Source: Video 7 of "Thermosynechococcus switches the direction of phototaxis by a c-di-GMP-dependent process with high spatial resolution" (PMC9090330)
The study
The authors film live cells of the thermophilic cyanobacterium Thermosynechococcus vulcanus on a glass surface at 45°C, shine coloured LED light from one side, and test how light colour, photoreceptor genes and type IV pili affect cell movement.

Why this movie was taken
It is the wild-type reference for the same light sequence given to photoreceptor mutants. Cells are unlabelled and imaged with a 10x objective in near-infrared light (about 850 nm); a filter removes the lateral light, so its colour is not visible in the frames. Lateral light comes from the right from time 0, in three 4-min phases: green (0 to 4 min), green plus blue (4 to 8 min), green (8 to 12 min). The printed clock, read as min:s, runs from -01:00 to 13:56, about 4 s per frame (worked out from the clock and frame count). The time before 0 and after 12 min appears to be without lateral light. Single panel, 750 × 563 µm, about 1.2 µm per pixel.

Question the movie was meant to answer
Do the cells' movement, its direction relative to the light, and their grouping change across the light phases, and if so when?

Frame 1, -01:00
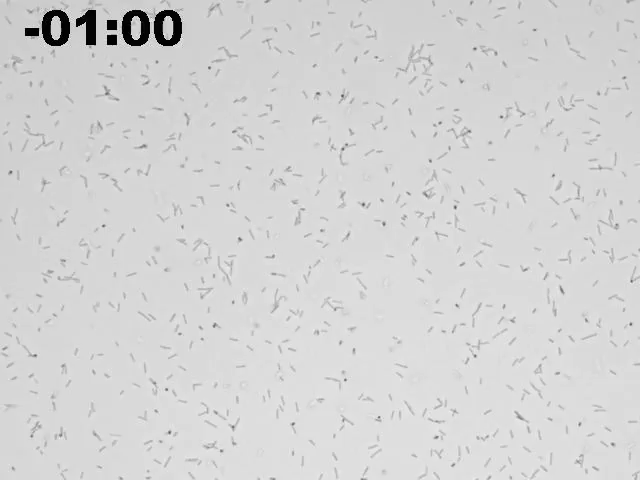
Each short rod is a single *Thermosynechococcus* cell or a dividing pair lying on the glass, near its growth optimum at 45°C. In this organism and its relatives, cells crawl by type IV pili: filaments extend from the cell, stick to the surface and are pulled back by retraction motors, dragging the cell along. To steer, a cell must sense where light comes from and bias which pili are active. Photoreceptors that absorb blue or green light, including cyanobacteriochromes, can feed into this choice, some by changing the second messenger cyclic di-GMP, which also influences adhesion and clumping in cyanobacteria. The light sequence asks whether wild-type cells set their direction under green light and change it, or their grouping, when blue is added.

One minute before lateral light, the population is scattered and without evident order. The rods' long axes point every way, most cells are alone, and the rest form loose groups of a few to perhaps a dozen touching cells, with no large aggregates. The compact dark dots are probably cells tipped up on one pole, seen end-on, though debris could look similar. A single frame cannot show whether the cells are already moving; this is the baseline for both spacing and grouping.

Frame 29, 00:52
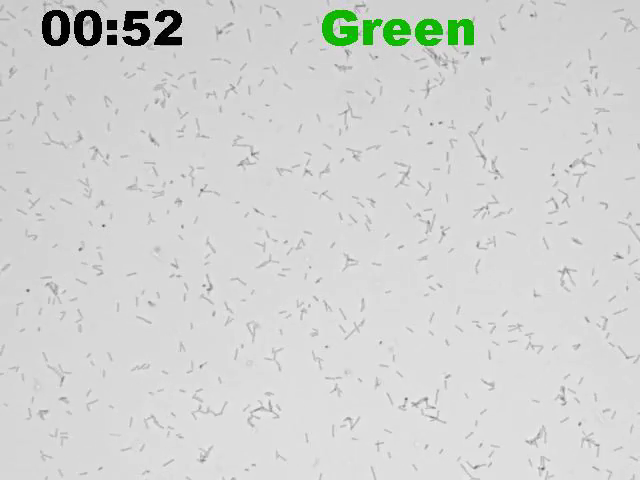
The cells were already crawling before the lateral light. Lone rods shifted by a median of roughly 0.7 µm/s between views with no shared direction, so pilus-driven movement, probably the known type IV pilus retraction, was active without it.

Green light changes posture and grouping first. Within 8 s the compact, probably end-on cells fall from about 50 to about 20, and steps lengthen to about 1 µm/s for some 20 s. This species can also walk upright on one pole, with less directional persistence [PMC12288463], so light probably brings upright cells down onto the glass. By 00:20 rods lie end to end or side by side in about 20 sizeable groups, against a handful before. Moving cells probably meet and hold on to each other through pili or surface polysaccharide. The abrupt onset suggests a light signal, though livelier cells would also collide more; a cyclic di-GMP rise is less likely, because green light favours its breakdown in this species [PMC5871770].

Direction follows. A net lightward drift of the population appears at about 00:24 to 00:28, levels off by about 00:40 and holds to 00:52, so steering sets in roughly half a minute after the light.

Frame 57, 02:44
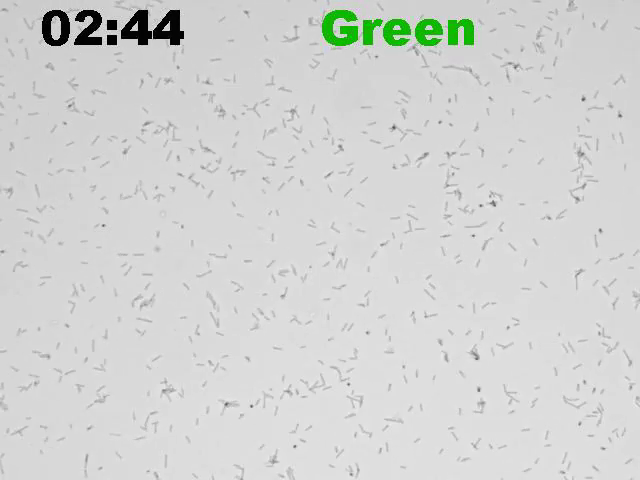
The cells hold a steady lightward bias. The net drift set up in the first minute continues without fading, and several small groups in the half nearer the light advance toward it over successive views at very roughly 1 µm/s, trading members as they go. An upright-lying rod among them stays in place, which argues against flow or stage drift. Not every group follows: one chain of cells barely shifts, and the rods still point every way, so steering does not require cells to align their long axes with the light. Other work shows that this species can also travel perpendicular to its long axis, with pili working asymmetrically at both poles [PMC12288463]; pili are not visible here.

Grouping has not built further. The chains seen at 00:52 break up and others form, and the share of cell area in large groups eases from about a sixth to about a tenth, still several times the level before light. Individual contacts are therefore short-lived, but the light-on rise in grouping has only partly relaxed. Compact dark dots stay at less than half their earlier number, so most cells remain flat; some of the dots are fixed and may be debris.

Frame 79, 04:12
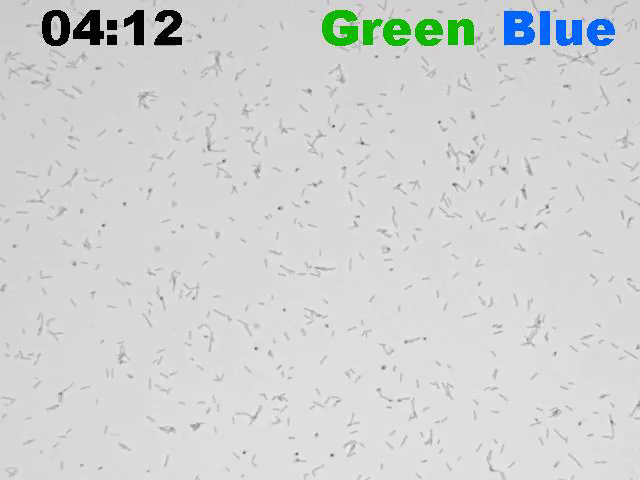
The cells keep steering toward the green light, and the evidence for it is firmer. One loose cluster in the half nearer the light can be followed through the whole interval, advancing roughly 80 µm lightward at about 1 µm/s even as its members rearrange. A second small group moves the same way in the last 40 s or so, and a group farther from the light creeps lightward more slowly. Groups can therefore travel while their contacts turn over, probably because many cells bias their pilus activity the same way.

Blue has been on for only about 12 s. No reversal or burst of clumping is evident: the lightward drift is undiminished, and many cells remain single. The cells may nevertheless have noticed the change. For about 8 s their steps lengthen slightly, and the compact, probably end-on dots rise from about 20 to about 30. Some cells may be tipping upright for a moment, although such counts fluctuate and the rise is small. Any slower signalling change, such as in cyclic di-GMP, would need later frames.

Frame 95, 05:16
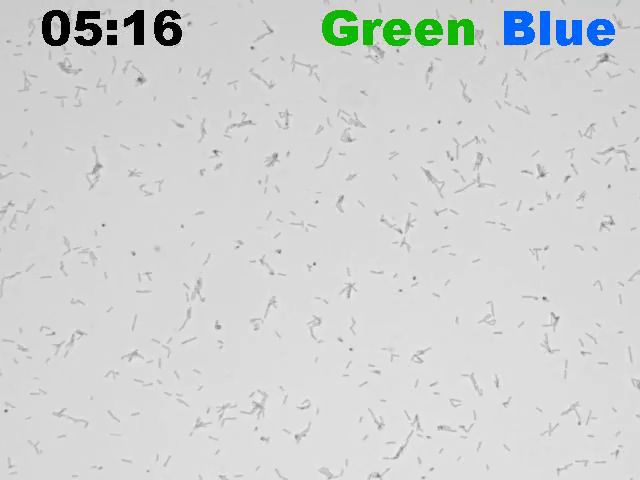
Adding blue seems to have removed the cells' lightward bias and may be starting to reverse it. The loose clusters that can be followed kept advancing at first, but stalled by about 04:44. By 05:16 the cluster tracked earlier in the half nearer the light and one in the far half had slipped back by one to two dozen micrometres. Another simply stays put, while fixed dots rule out stage drift. The cells still rearrange between views, so their pili are probably still working and the steering is what changes. A lag of some 40 s fits a signalling step, perhaps blue-sensing cyanobacteriochromes raising cyclic di-GMP, as known for this species, though neither is visible here. Crowding or chance pauses could also stall a few groups.

More cells now sit in compact, star-shaped clusters with wider bare glass between them, but many remain single and contacts were short-lived before. The end-on-looking dots of 04:12 have become fewer, so blue has not kept cells upright.

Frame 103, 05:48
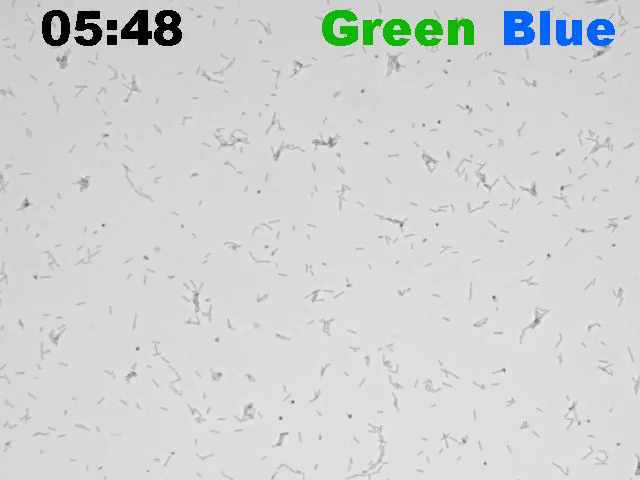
Under green plus blue, the cells now look reversed rather than merely stalled. The star-shaped cluster near the middle travels steadily away from the light, about 40 µm in 32 s, a speed similar to the earlier lightward advance. Several other clusters, on both sides of the field, retreat more slowly by roughly 15 to 30 µm, while a few hold their place, as do the fixed dots. Crowding or chance pauses could explain stalling but not this shared retreat, so steering has probably changed sign: each cell still reads the light's direction but favours pili on the opposite side. Cyclic di-GMP, raised by blue-sensing receptors, could be the switch, though it is not visible here.

Grouping has risen along with the reversal. Large groups hold nearly a quarter of the cell area throughout this interval, about twice their share just before blue took effect, and fewer rods lie apart. Single contacts can still be brief: two groups joined through a long end-to-end chain around 05:32 had separated by 05:44. More cells therefore seem to stay in groups although partners change. Blue could be making cells stickier, or groups could be colliding as they turn back.

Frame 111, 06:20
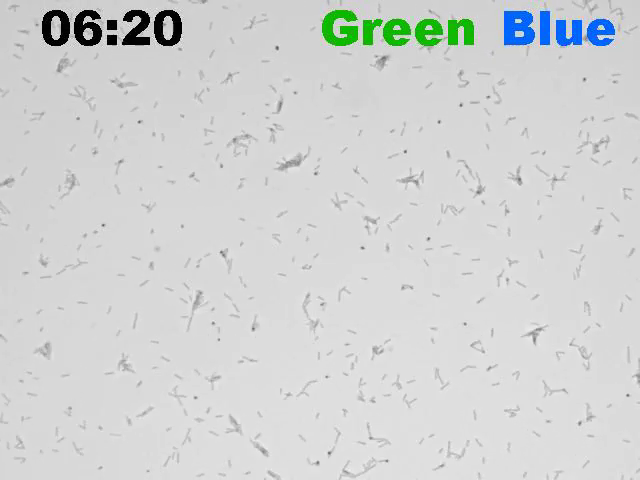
The cells keep steering away from the light under green plus blue, and their groups now merge as they travel. Several clusters retreat by about 15 to 35 µm in 32 s while fixed dots hold still. Others, such as two in the half of the field nearer the bottom edge, barely move, and one loose group tightens with a slight lightward shift, so the bias acts on the population rather than on every group.

The clearest grouping event joins two neighbouring clusters. A thin bridge of cells links them by 05:52, becomes a continuous curved band by about 06:04, and shortens into one dense aggregate by 06:16. The lightward cluster does most of the travelling, so retreat alone could cause the collision, while cells probably pull on one another with pili and stick through surface polysaccharide.

Some contacts now last and compact. Large groups hold a little over a quarter of the cell area, so clumping is raised across the population, even though many cells remain single. High cyclic di-GMP could favour such adhesion: in other work on this species, blue-activated SesA makes it and cellulose-dependent aggregation follows [PMC5871770]. The frames cannot separate that from collisions during the retreat.

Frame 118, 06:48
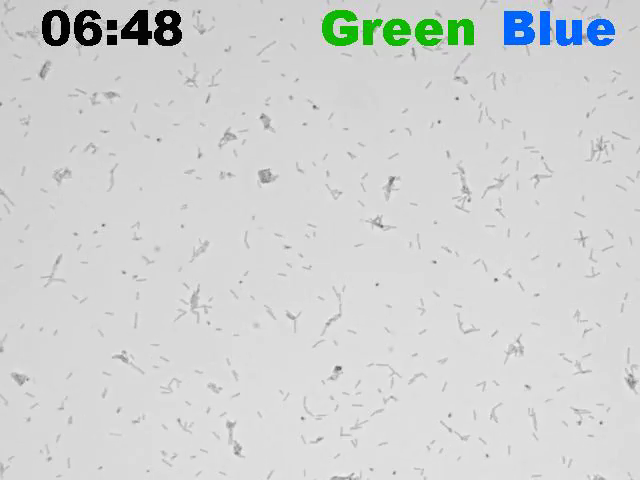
The retreat from the light is now shared across most of the field, so the blue-added state still holds the cells' steering reversed. In 28 s about two thirds of the clusters that can be followed, at many distances from the light, move clearly away from it, most by roughly 10 to 25 µm and a few by 30 to 45 µm. Others stay put or shift slightly lightward, and fixed dots still rule out drift.

The aggregate formed by the earlier merger holds together and tightens from an elongated mass into a compact block by about 06:28 to 06:36. It travels nearly 40 µm, slowing from almost 2 to about 1 µm/s. Its cells probably pull themselves together with pili while their combined bias drags the block, so tight adhesion does not prevent movement. The slowing could reflect opposing pulls or local surface contact.

Cohesion remains uneven. Two neighbouring groups draw close around 06:40 but lie apart by 06:48, and many cells remain single. Any cyclic di-GMP effect on adhesion is therefore still a guess, better separated from the steering reversal.

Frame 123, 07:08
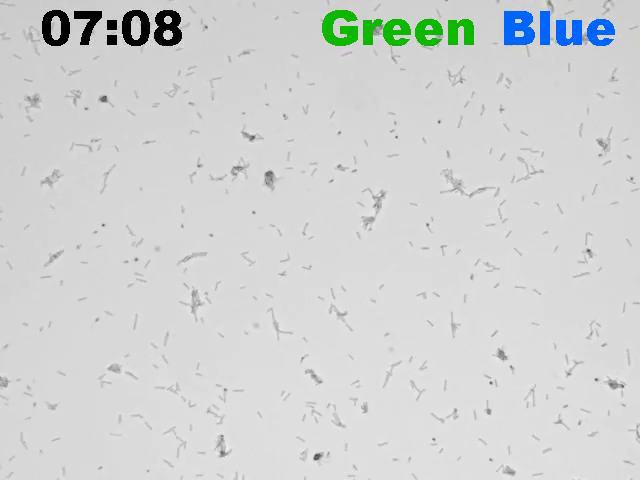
The population keeps its steering away from the light, and the added blue now coincides with groups packing more tightly, although the bias does not bind every aggregate. In 20 s many clusters across the field retreat roughly 12 to 27 µm, while the star-shaped cluster on the far side of the middle holds its place. The dense block from the earlier merger jumps about 20 µm away from the light within 4 s, then drifts back lightward to near its starting point; another group also moves slightly lightward, mostly crosswise. Such large aggregates probably move by the changing sum of their members' pilus pulls, so the earlier slowing may have been the start of a tug-of-war.

Two neighbouring groups join into one cluster by 07:08, and another pair links by a cell bridge from about 06:56. Some loose groups contract into small, dark clumps, probably because cells pile up or tip upright. The change is population-wide: large groups now hold about a third of the cell area, roughly three times their share in the green phase, and separate objects have fallen by more than a third. Surface adhesion could explain this, as could repeated collisions during the retreat, and many cells still remain single.

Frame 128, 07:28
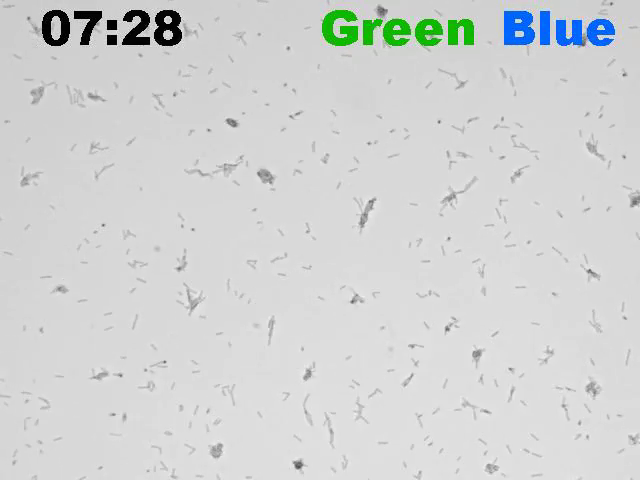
With green plus blue still on, the cells keep steering away from the light, while grouping shifts toward compaction. In 20 s several clusters retreat about 20 to 35 µm, and a dense aggregate enters from the light side. Fixed dots and single rods again rule out drift. The bias is still not binding on every group: one cluster moves about 25 µm lightward as it contracts, two slide mostly crosswise, and the dense block barely shifts, perhaps because its members' pulls now nearly cancel.

Several spread or branched groups draw in, as when a two-lobed group near the middle closes into one narrow bundle and others round up into clumps. Cells probably haul on neighbours with pili and then stick through surface polysaccharide. Loose chains persist elsewhere, including separate groups left of the dense block that link into one string. Repeated tightening makes stronger cohesion under blue more plausible, perhaps through cyclic di-GMP, but many cells remain single and collisions during travel could also feed it.

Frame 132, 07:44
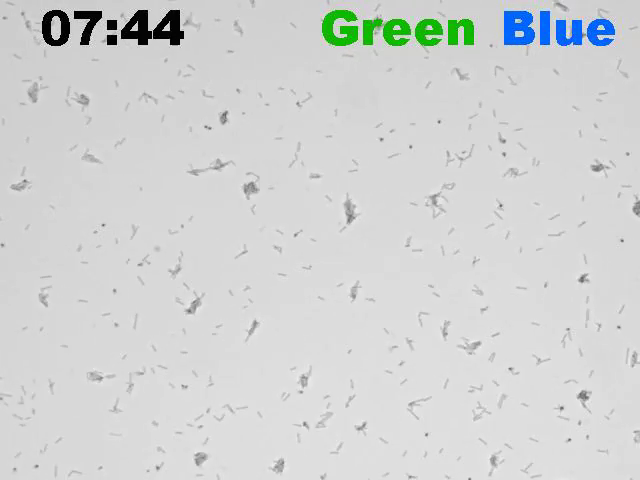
With blue still added, the cells keep steering away from the light. In 16 s many clusters on both sides of the field retreat roughly 10 to 27 µm, while fixed dots and several single rods stay put. The bias still does not carry every group: a few clusters barely move, and one near the light slides mostly crosswise.

The middle bundle moves steadily at about 1.5 µm/s as it contracts into a spindle, suggesting many small, agreeing pulls. The dense block instead jumps about 20 µm away from the light within 4 s, then nearly stops. Its earlier stillness was therefore a pause, probably balanced pulls or held attachments that suddenly gave way.

Compaction remains reversible. The linked string beside the block shortens and other groups narrow, but a group on the light side of the middle bundle opens into loose branches while retreating. Many cells stay single, so cohesion still looks like a shifting balance of collision, pulling and sticking; any cyclic di-GMP effect on it remains a guess.

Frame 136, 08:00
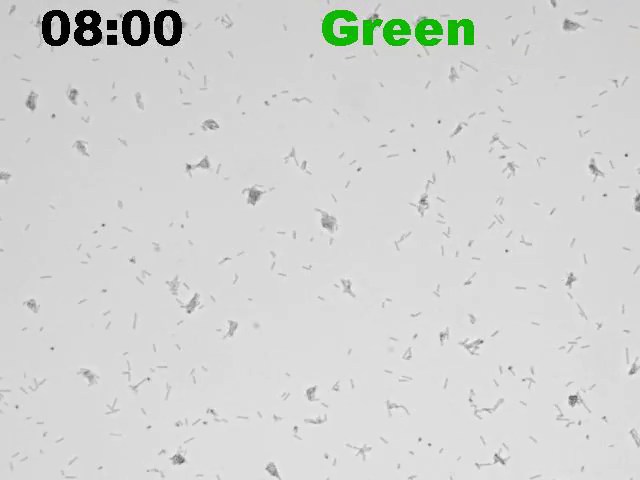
In the last seconds of blue, the cells are still steering away from the light, so the reversed bias has lasted to the end of the phase without visible adaptation. Over 16 s many clusters across the field retreat roughly 10 to 35 µm, while fixed dots and several single rods hold still. The middle group covers about 30 µm at a nearly even pace as its spindle shortens into a broader clump. A few clusters hardly move, and another slides crosswise.

The dense block creeps away, then jerks about 13 µm lightward in the final 4 s. Its earlier swings make another shift in opposing pilus pulls the likelier explanation than blue removal. Cohesion still goes both ways: the branched group on the light side narrows again, while another dense clump opens into a flatter fan.

Blue has only just gone off at 08:00. If signalling again takes tens of seconds, a return to lightward steering should not show yet. A reversal under green alone would show that the switch depends on blue and is reversible.

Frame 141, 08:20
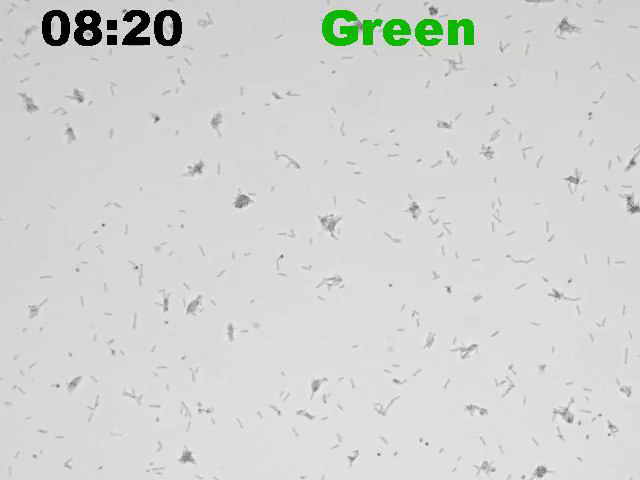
Twenty seconds after blue was removed, the cells' retreat from the light is weakening but has not reversed. Several clusters in the half nearer the light still retreat by about 10 to 30 µm, while many farther away nearly stall or edge lightward by no more than about 10 µm; fixed dots exclude drift. The middle group backs up slightly until about 08:08, then creeps back past its starting place. A dense neighbour slides nearly 20 µm away in the first 8 s and then stops. Some retreat persists on both sides, so the slowing is uneven.

This resembles the delay after blue was added and suggests that a signal built up under blue, perhaps cyclic di-GMP, takes time to decay. Pauses from opposing pilus pulls could look similar over so short a span.

Several dense groups open into star-like shapes with rods protruding, yet a short chain joins a cluster near the light, breaks and reattaches. Cohesion may be easing, but such shape changes also occurred under blue.

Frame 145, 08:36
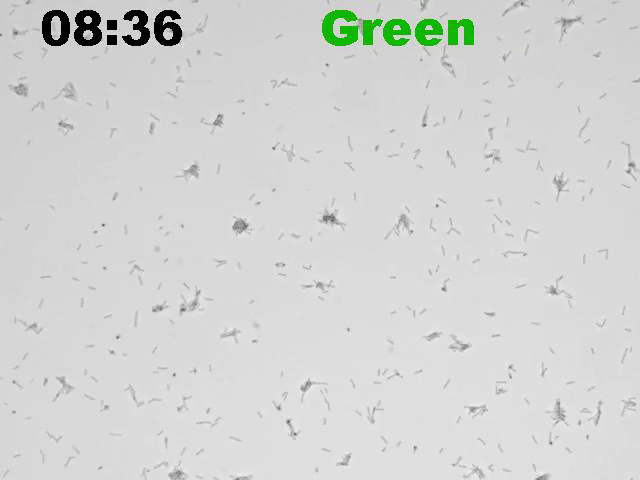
Thirty-six seconds after blue was removed, the cells have still not turned back toward the light. Their retreat is fading unevenly. Over these 16 s, many clusters on both sides of the field slip only about 5 to 15 µm away, against roughly 10 to 35 µm over the same time at the end of blue. Several hold place or shift a few micrometres lightward, and one dense group probably leaves the field on the light side. The middle group's slight lightward creep did not develop into travel, so it was no early sign of reversal. The dense block slides about 35 µm crosswise, so its pili probably still pull strongly but with little net bias along the light axis. A signal made under blue, perhaps cyclic di-GMP, may still be decaying.

Several clusters open into fans or star shapes with rods splayed outward, making eased cohesion more plausible. The block stays rounded and compact, however, so loosening is not general.

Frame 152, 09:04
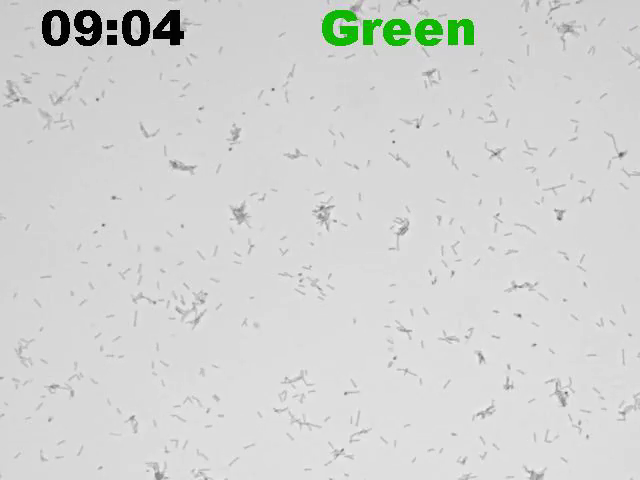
A minute after blue was removed, the cells have lost their shared retreat and their groups are coming apart at the same time. The population's net drift fades to about zero by 08:44 to 09:00, with no sustained lightward travel yet. Individual groups differ: the block and middle group barely shift along the light axis and one small group moves about 25 µm lightward, but a stretched group nearer the light retreats about 45 µm. Such a stall is what a passage from one sign of steering to the other would look like.

The dense block, still rounded at 08:36, begins opening within 4 s and is a splayed star by about 08:52. The cluster below the middle group sheds rods from about 08:40 and is a patch of mostly separate cells by 09:04. Groups near the far edge and along the bottom also open out, and the number of separate objects rises by about a fifth. Even so, large groups still hold about a third of the cell area, so loosening has only begun. The shared timing fits one blue-dependent signal, perhaps cyclic di-GMP that is now falling, acting on both steering and cohesion, though cells pulling outward without a common direction could also scatter a group.

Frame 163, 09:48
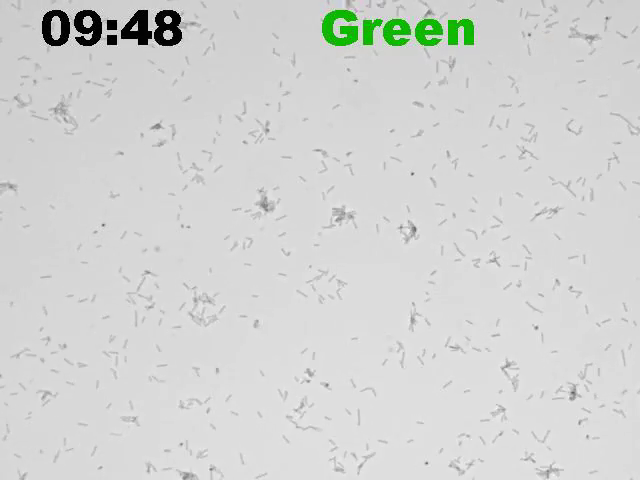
The cells have turned back toward the light, so their blue-added reversal is itself reversible under green alone. Over 44 s more than half of the clusters that can be followed, across the field, advance about 10 to 40 µm lightward while fixed dots stay put; a few still slip the other way. The star on the far side of the middle group, probably the former dense block, moves only a few micrometres until about 09:24, then travels steadily at just over 1 µm/s; the middle group advances less evenly. Net lightward drift of the population is clear from about 09:12 to 09:20, some 75 s after blue was removed, following the stall around 08:50. Blue likewise took some 50 s to cancel the lightward drift. That fits a slowly cleared signal, with falling cyclic di-GMP a plausible but unseen candidate.

The patch of mostly separate cells below the middle group shifts about 25 µm lightward without tightening, so steering probably belongs to each cell and needs no tight cluster. Loosening also continues: a dense group on the far side scatters into separate rods, and the share of cell area in large groups falls from about a third to a quarter. Both stars keep dense cores, however, so cohesion is eased rather than lost.

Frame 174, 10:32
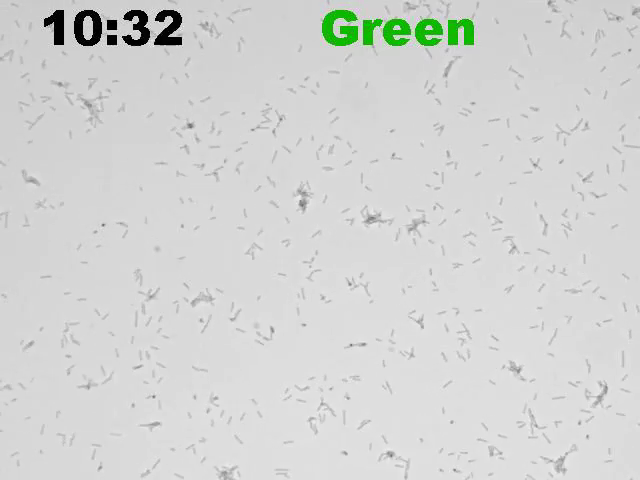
The cells keep steering toward the green light, so the restored bias now looks sustained, although groups respond unevenly. Over 44 s several clusters across the field advance about 25 to 45 µm, while fixed dots hold still. The former dense block covers roughly 45 µm, but nearly pauses around 10:04 to 10:16 before resuming at over 1 µm/s, so its steady run before 09:48 did not last. The middle group moves about 35 µm and narrows the gap to its lightward neighbour, which barely advances. Such differences probably reflect how members' pilus pulls and surface attachments add up.

Cohesion is still easing without disappearing. Cells leave the loose ring-like group on the far side of the middle: some string out lightward by 09:56, separate, and spread, while the remaining core tightens almost in place. The loose patch below the middle group spreads as its members shift lightward, supporting steering by individual cells. The three central clusters keep dense cores, so falling cyclic di-GMP, if it occurs, has not fully undone adhesion.

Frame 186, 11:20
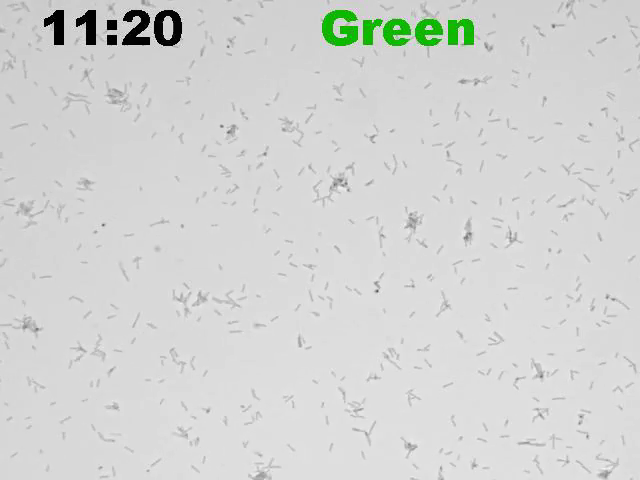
The cells keep steering toward the green light, and the restored bias now carries groups across the whole field. Over 48 s many advance roughly 30 to 60 µm while fixed dots hold still; a dense group leaves on the light side, and two others enter from the far side.

The middle group catches its nearly stalled lightward neighbour, and their rods touch or bridge by 10:48. The neighbour then pulls ahead at almost 2 µm/s while the middle group slows, and the gap reopens wider than before. Contact therefore neither fuses them nor holds them together, unlike the merger under blue, perhaps because adhesion is weaker now.

Cohesion is no longer simply easing. The cluster below the middle on the far side opens into a loose string almost in place, but another group loosens by 10:56 and is compact again by 11:20, and the departing neighbour narrows into a spindle. Across the field, the share of cells in large groups holds near a fifth. Pulling and sticking still rearrange groups while the steering persists.

